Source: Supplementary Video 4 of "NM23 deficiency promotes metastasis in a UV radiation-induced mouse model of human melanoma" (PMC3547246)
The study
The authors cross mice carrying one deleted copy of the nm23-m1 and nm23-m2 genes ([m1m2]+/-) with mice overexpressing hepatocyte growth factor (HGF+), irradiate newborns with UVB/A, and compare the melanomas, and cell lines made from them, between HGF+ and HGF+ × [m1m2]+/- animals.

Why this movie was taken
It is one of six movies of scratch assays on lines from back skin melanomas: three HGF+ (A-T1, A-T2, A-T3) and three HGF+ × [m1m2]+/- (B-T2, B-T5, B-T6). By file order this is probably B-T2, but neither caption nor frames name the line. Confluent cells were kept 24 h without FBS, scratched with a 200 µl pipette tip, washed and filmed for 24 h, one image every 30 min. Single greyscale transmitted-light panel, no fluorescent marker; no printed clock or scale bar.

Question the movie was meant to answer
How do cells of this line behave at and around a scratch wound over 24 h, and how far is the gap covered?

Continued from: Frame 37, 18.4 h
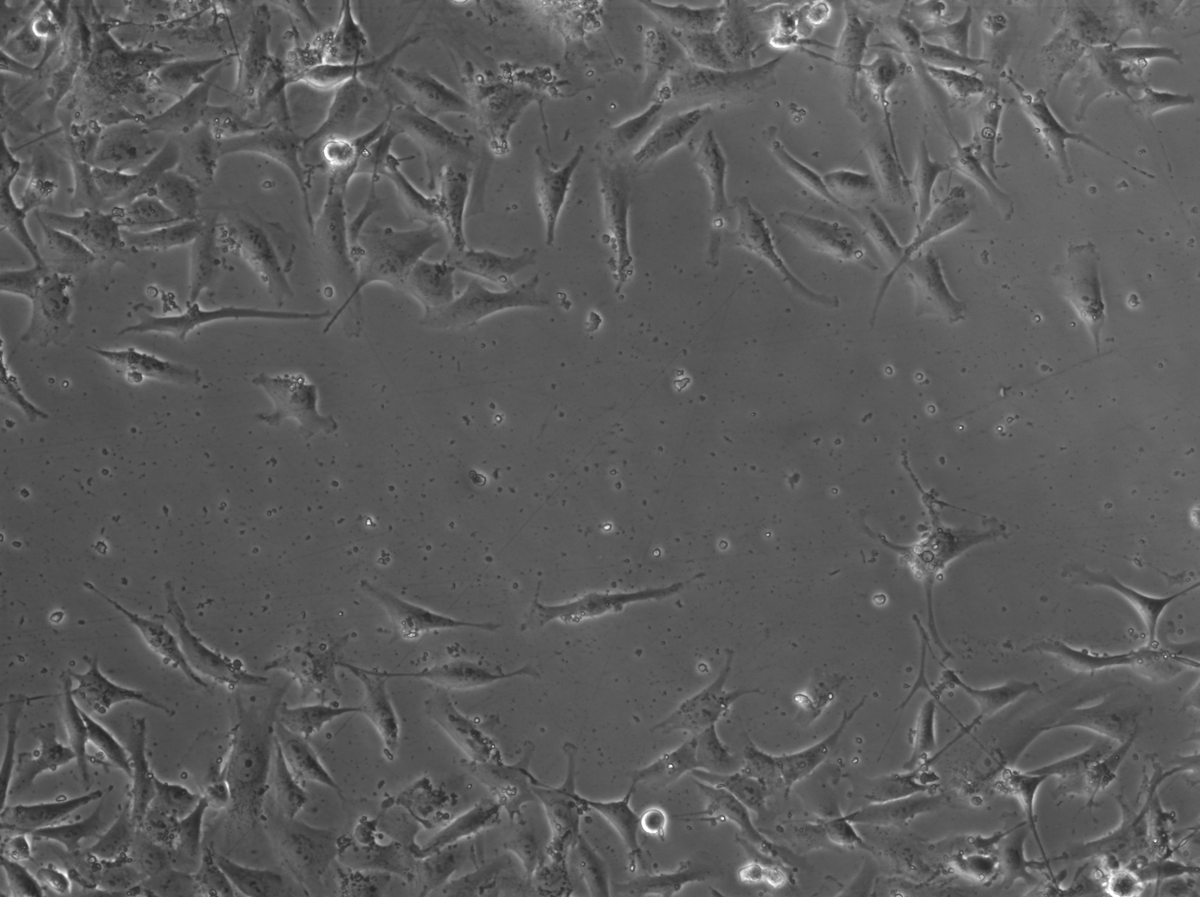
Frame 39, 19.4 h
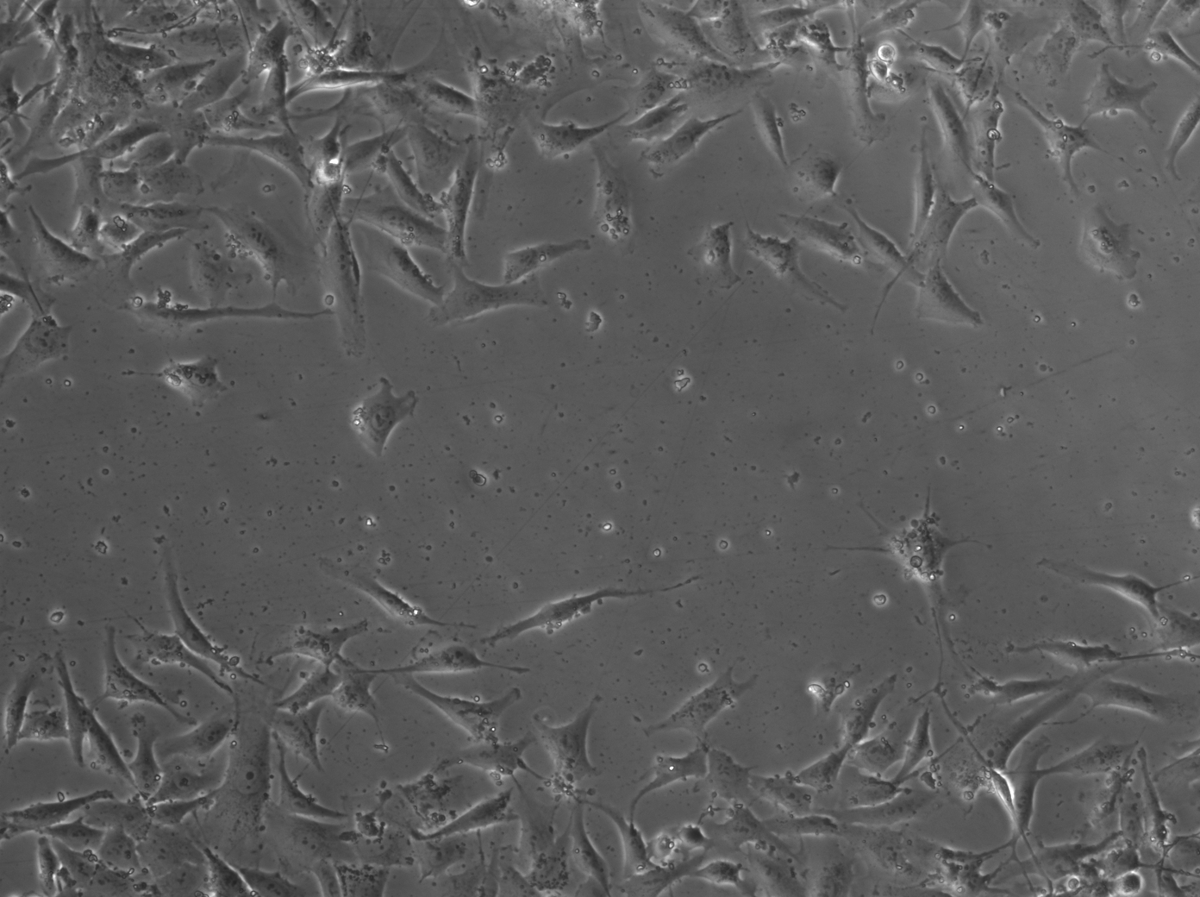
The two loners ahead of the dense cluster now move furthest, but mostly along the wound rather than across it. The farther one keeps the direction it took at 18.4 h, throwing out a fresh lamella by 18.9 h and drawing its body after it. The other bunches from a spindle, then crawls the same way as a polygon with a thin tail, probably myosin contraction followed by new protrusion.

The forked-process cell loses its spread front: its lamellae shrink to thin spikes around a compact body still tethered to its margin. The body looks granular partly because it carries the fragments it gathered earlier. The retraction could be pre-mitotic or due to lost adhesion. The cell that had entered mid-gap respreads nearer its margin, tail gone.

Divisions continue on both margins. A cluster-edge cell rounds by 18.9 h and is probably two respreading daughters by 19.4 h; a sphere across the wound becomes a pair by 18.9 h. The shrunken edge cell there stays small but still bears a thin lamella beside its refractile body, so it is attached and its fate is open. About a third of the original width remains free of cells.

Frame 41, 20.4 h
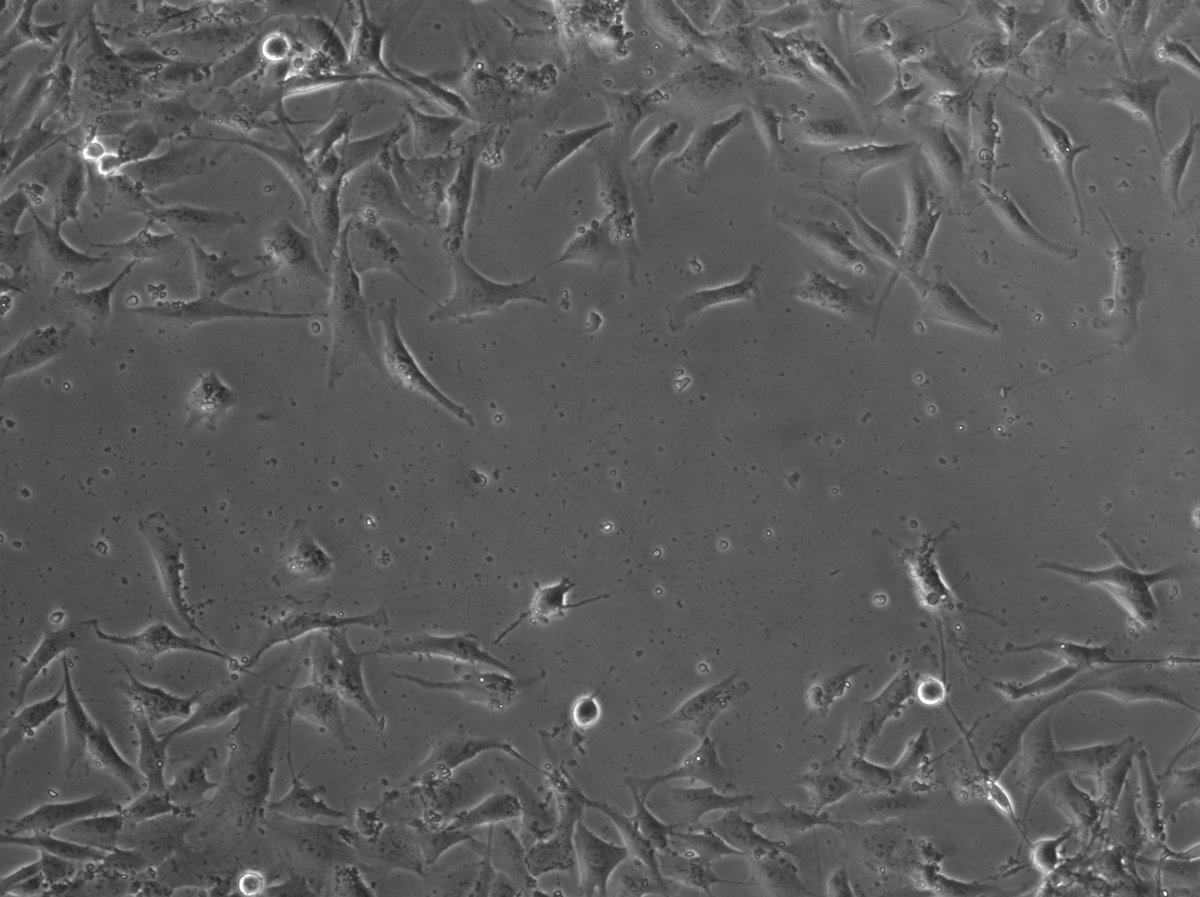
Cells at several points along both margins now point into the gap again, while others leave migration to divide. The farther loner ahead of the dense cluster swings back beside a long edge cell by 19.9 h, then stretches into a spindle aimed into the wound; contact with that neighbour may have helped reset its polarity. The other loner edges inward but shrinks to a compact, spiky body. Farther along this margin, the cell that had entered mid-gap turns gapward again, trailing a tail.

Across the wound, one spindle bunches, then moves ahead as a small fan, whereas its longer neighbour contracts to a compact body with thin processes, perhaps before mitosis. The forked-process cell regains short front lamellae, making pre-mitotic retraction less likely. The shrunken edge cell extends a tapering process and a wider lamella, so it is alive and respreading.

A cluster sphere at 19.9 h is a touching pair by 20.4 h, and flattened edge cells opposite become spheres within 30 min, so cycling persists. The margins begin to close again, leaving roughly a quarter of the original width free of cells.

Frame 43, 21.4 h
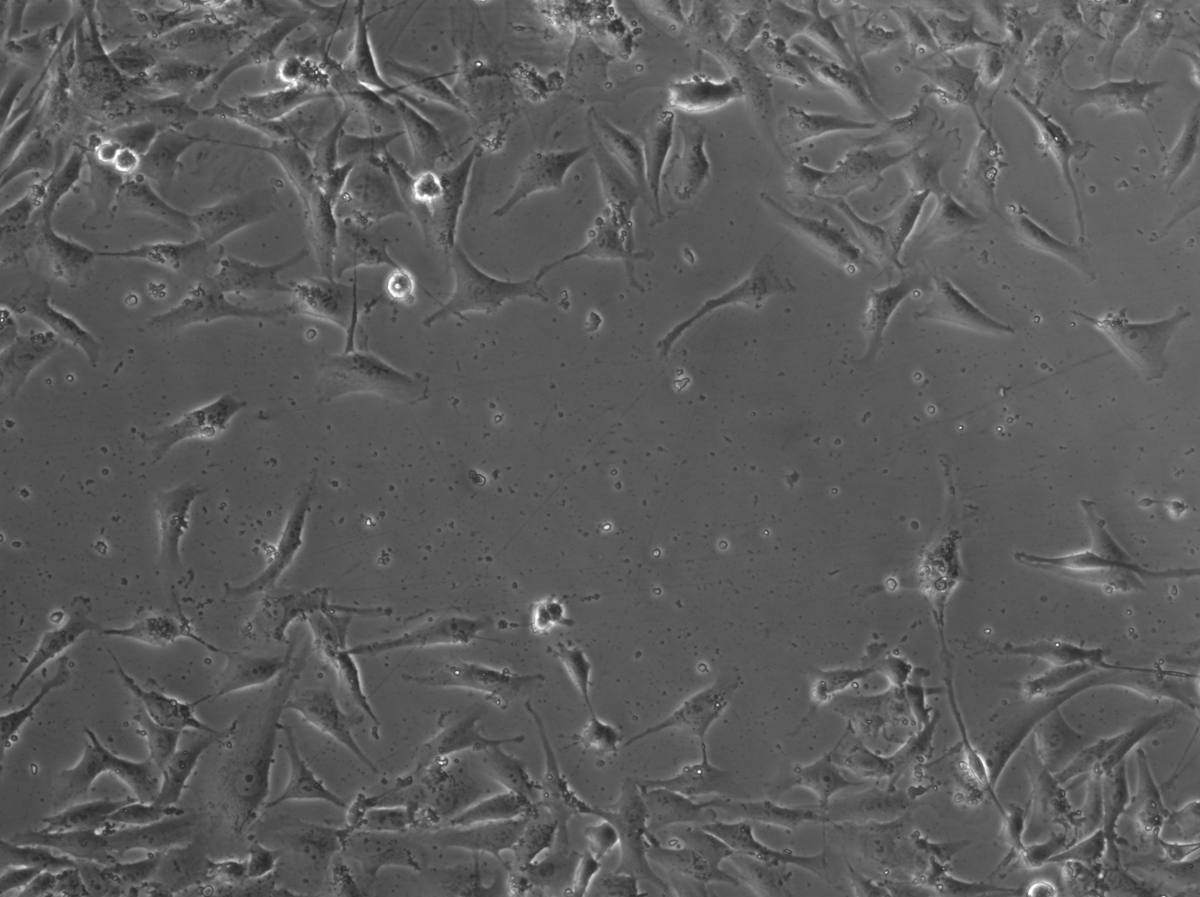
Division and migration now trade places within single cells. Ahead of the dense cluster, the farther loner, last seen as a spindle aimed into the gap, pulls its body back by 20.9 h, leaving only a thin process forward, and is a sphere by 21.4 h, probably entering mitosis. The long edge cell beside it does the opposite: it slides out, spreads a broad lamella and drags a thin tail. The other loner respreads from its compact state.

Across the wound, the contracted cell with thin processes is a touching pair by 20.9 h, confirming that its retraction was mitotic. Two spheres there also split, and one pair's daughters are crawling apart on a thin strand by 21.4 h. The cluster's pair stays rounded for an hour, so respreading speed varies.

The forked-process cell repolarises, sending a thin front process inward. A long thin strand still connects its rear to a spindle cell in its margin; it may be the cell's own tail or a process of that margin cell. Cells from opposite margins draw closer at the cluster's end, and about a quarter of the original width remains free of cells.

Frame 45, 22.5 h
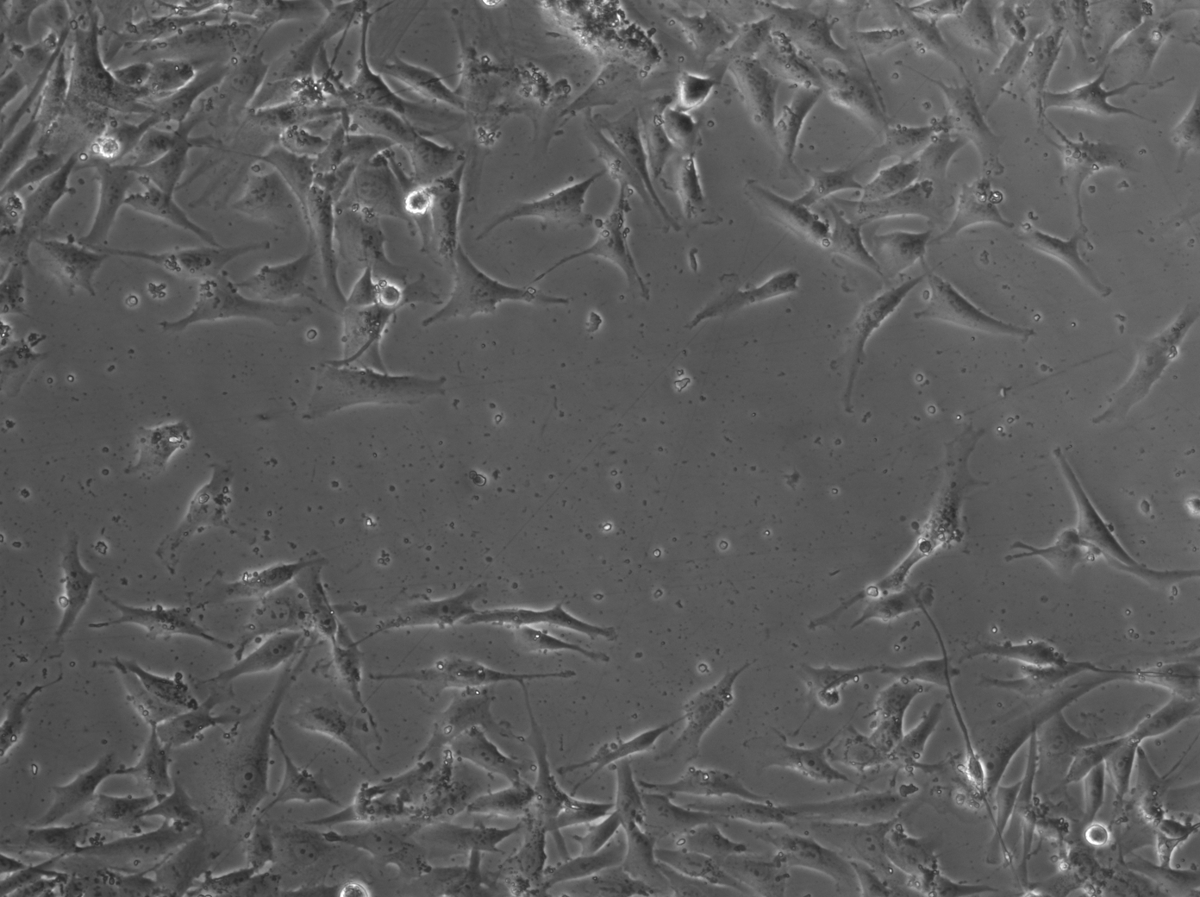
The divisions under way at 21.4 h are finishing, while single cells extend the front unevenly. On the dense cluster's margin, the sphere beside the long edge cell, probably the farther loner, is a two-lobed pair by 22.0 h; at 22.5 h a small round cell remains beside a flattened one, so the daughters seem to re-adhere at different speeds. Farther along, an elongated refractile cell becomes a pair by 22.0 h and is already angular and flattening by 22.5 h. Opposite, a rounded edge pair spreads into two spindles lying along the wound.

The forked-process cell converts its thin front process into a broader lamella and moves its body up behind it, probably through new adhesions and myosin pull. The long strand behind it stays put, and by 22.5 h it ends at a neighbour that has come up there, so it is probably not this cell's own tail.

Near the cluster, the other loner contracts as a cell from the opposite margin lies close by; contact repulsion is possible, but contact is not clear. At the wound's far end, the cell that had entered mid-gap and a spindle from the other margin stretch toward each other. Between a fifth and a quarter of the original width remains free of cells.

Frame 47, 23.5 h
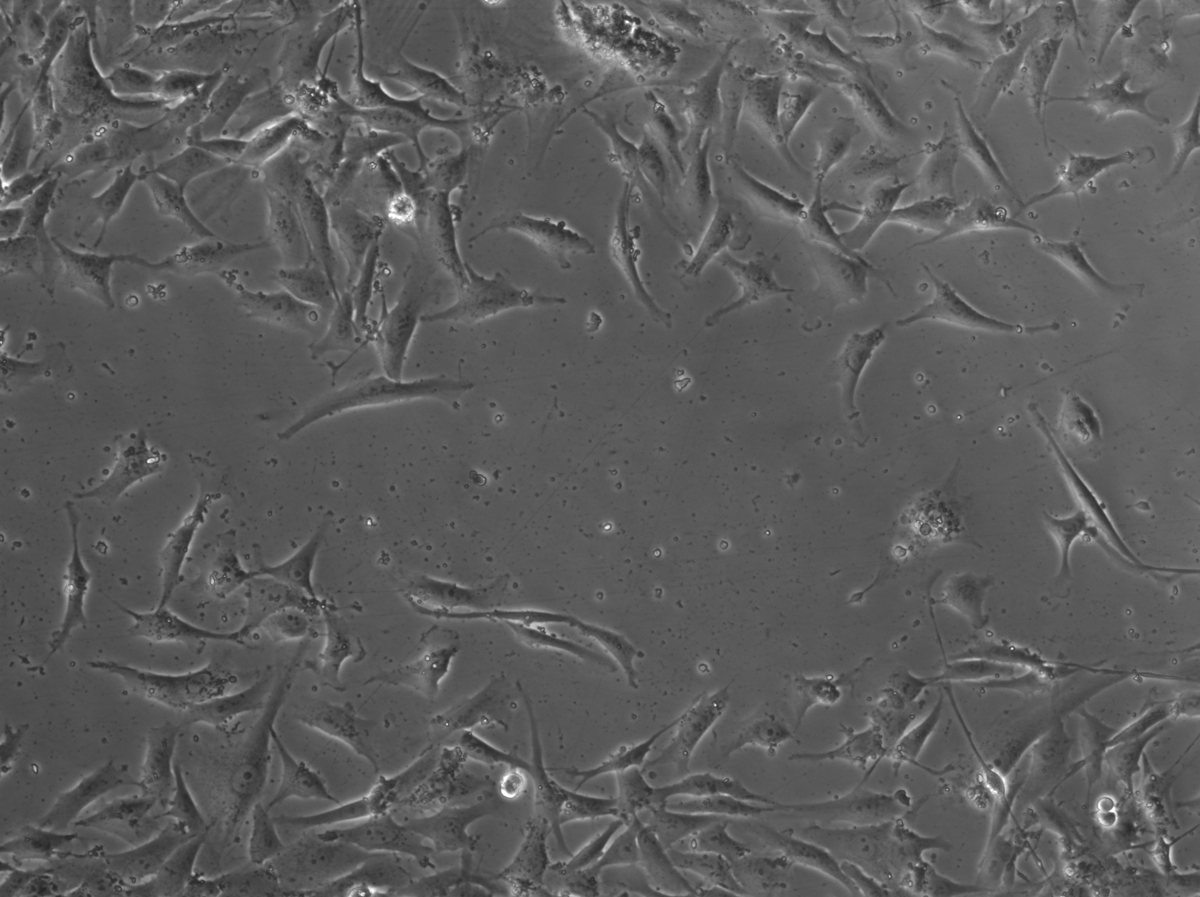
Near the end of the film, cells from opposite margins are reaching each other at both ends of the wound, while a band between stays bare. At the dense cluster's end, the other loner ends its contraction and sends out a process, whose tip meets or nearly meets that of a spindle lengthening from the opposite side. At the far end, the cell that had entered mid-gap crosses deeper and shortens into a compact oval right beside the tip of the spindle reaching out from the other margin. Behind the long edge cell, the small round daughter loses its refractility by 23.0 h, and spread cells occupy its place at 23.5 h; the edge cell thins into an arc along the wound.

The forked-process cell pulls in its new lamella and becomes a compact, granular body with thin processes, so its gain is not consolidated. Contraction, mitotic entry or damage could explain this. The neighbour behind it flattens and separates.

A sphere on the forked-process cell's margin splits and another appears, while the cluster's sphere blebs without visibly dividing. Proliferation and individual, weakly directed migration together thus give only partial closure.

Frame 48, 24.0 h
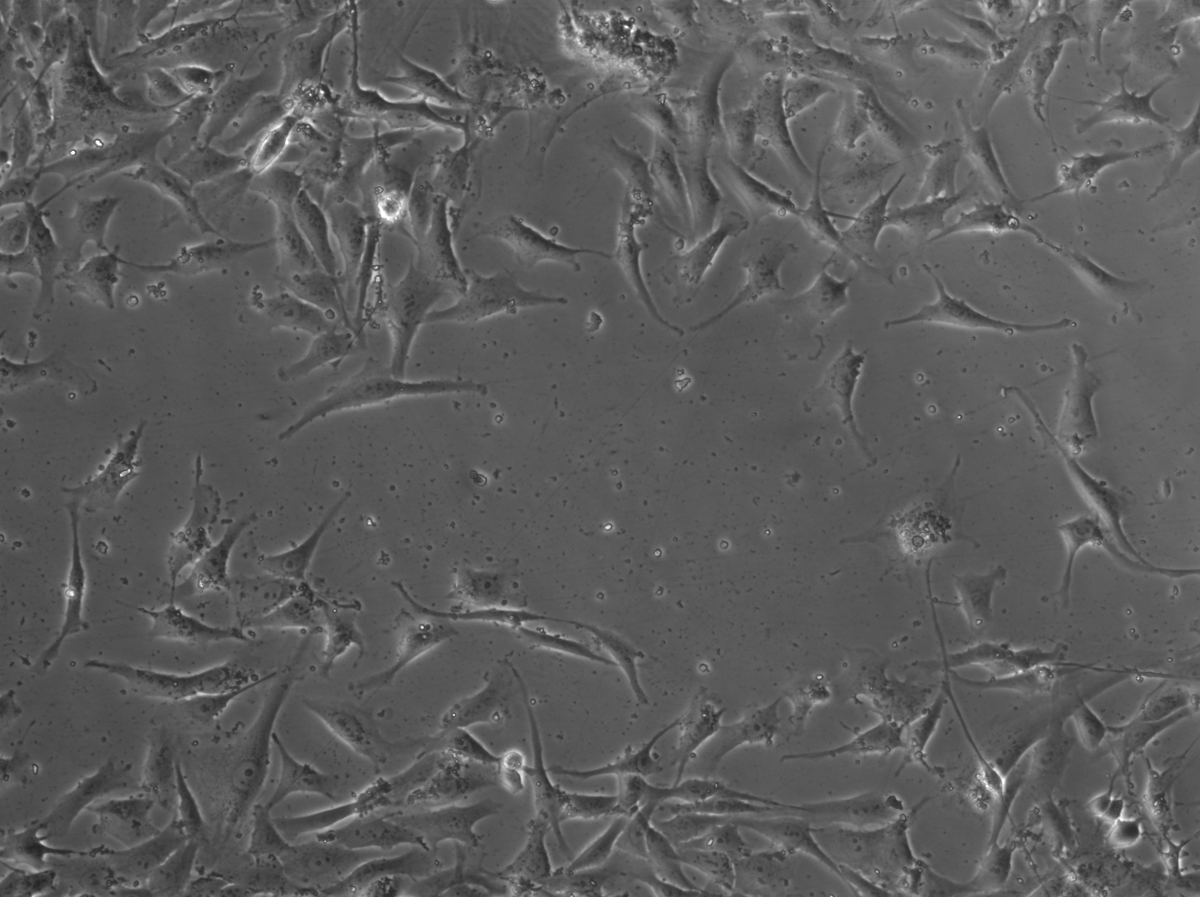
The film ends with single cells still probing the gap and others dividing, so the wound is narrowed but not closed. Behind the long edge cell, a flattened cell slides out of the dense cluster with a broad lamella, and a cell at that end of the wound also spreads inward. The other loner points a process toward the cluster's margin while staying close to the opposite spindle, which could begin a bridge. At the far end, the compact oval re-elongates and its rear touches or overlaps the spindle from the other margin, the clearest meeting of cells from the two sides.

The forked-process cell withdraws its rear process but remains granular rather than becoming a smooth sphere, making mitotic entry less likely than contraction or damage; carried fragments account for part of the granularity.

A sphere on the forked-process cell's margin becomes two-lobed, probably dividing, and a cluster cell turns refractile. The blebbing sphere has still not split after about three hours, so arrest or death is possible. After 24 h, about a fifth of the original distance between the margins is still bare: continued division and motility do not add up to coordinated advance. This film alone cannot assign that to NM23.

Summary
A tip scratch removed a strip of mouse melanoma cells, leaving free substrate between two ragged margins. Within 0.5 h edge cells respread, probably by Rac- and Arp2/3-driven actin assembly. By 3.6 h they were migrating as loosely linked individuals: a process or lamella extended first, the body followed, and the tail released last. A first division was visible at 2.0–2.6 h, several more at 4.6–5.6 h, and a surge came at 9.2–10.2 h despite prior serum withdrawal. Daughters usually re-adhered within about an hour, and some then moved ahead. The former leader, for example, divided by 11.7 h and one daughter was spreading gapward by 12.3 h.

From 13 to 24 h single cells probed ahead, reversed, slid along the wound or left migration to divide, so leadership kept changing. Weak cell–cell adhesion and unstable polarity probably explain the uneven front. By 24.0 h both margins were well populated and single cells from opposite sides were meeting at both ends of the field, but a central band stayed bare.

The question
The movie answers it partly. These cells close the wound from both sides by individual, weakly directed migration plus continuing division, not as a sheet. Frames at 3.6, 10.7, 14.3 and 19.4 h show this. The mean cell-free distance between the margins falls by about 80% in 24 h (75–84% depending on the threshold), and the cell-free share of the field from about 91% to 36%. Half the distance is gone by about 12 h; progress nearly pauses between 16.3 and 19.4 h, when the front cells reverse and turn, then resumes. Closure is incomplete, and the covered zone is sparse in places. By the same measure, two other films of the series lose only about 45% and 34% of their gap, so this culture closes comparatively well. With one field each, unlike contrast and wound shape, no scale and uncertain lines, this says nothing on the effect of NM23. The movie also cannot separate migration from proliferation precisely.

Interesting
First, round, refractile cells number six to eight per frame at 9.2–10.2 h, against none to two between 5.6 and 8.7 h, with smaller peaks near 5.1 and 11.7 h. This could mean partial synchrony after serum withdrawal, or release from crowding. Clustering is fairly sure, its cause is not. Count mitoses near and far from the wound with a FUCCI reporter, with and without serum or a Met inhibitor.

Second, the forked-process cell advanced by 14.3 h, then repeatedly extended and retracted, and was compact and granular at 19.4 and 24.0 h without dividing. It may lack a dominant front, be stressed, or be burdened by the fragments it had carried since about 5 h. The behaviour is clear, the cause is a guess. Track it with Rac and RhoA activity sensors and a viability dye.

Third, cells gather loose fragments. The forked-process cell drew some in on shortening processes at 4.6–6.6 h, a cell picked up a clump at 15.8 h, and both loners carried bright particles for hours. Capture and transport are clear; uptake is not, since fragments could simply stick to the surface. Melanoma cells can engulf dead cells [PMC10453162], and silencing NM23-M1 reduces engulfment by mouse macrophages [PMC6819981], so this may be worth comparing between genotypes. Add pH-sensitive labelled debris, with and without uptake inhibitors.

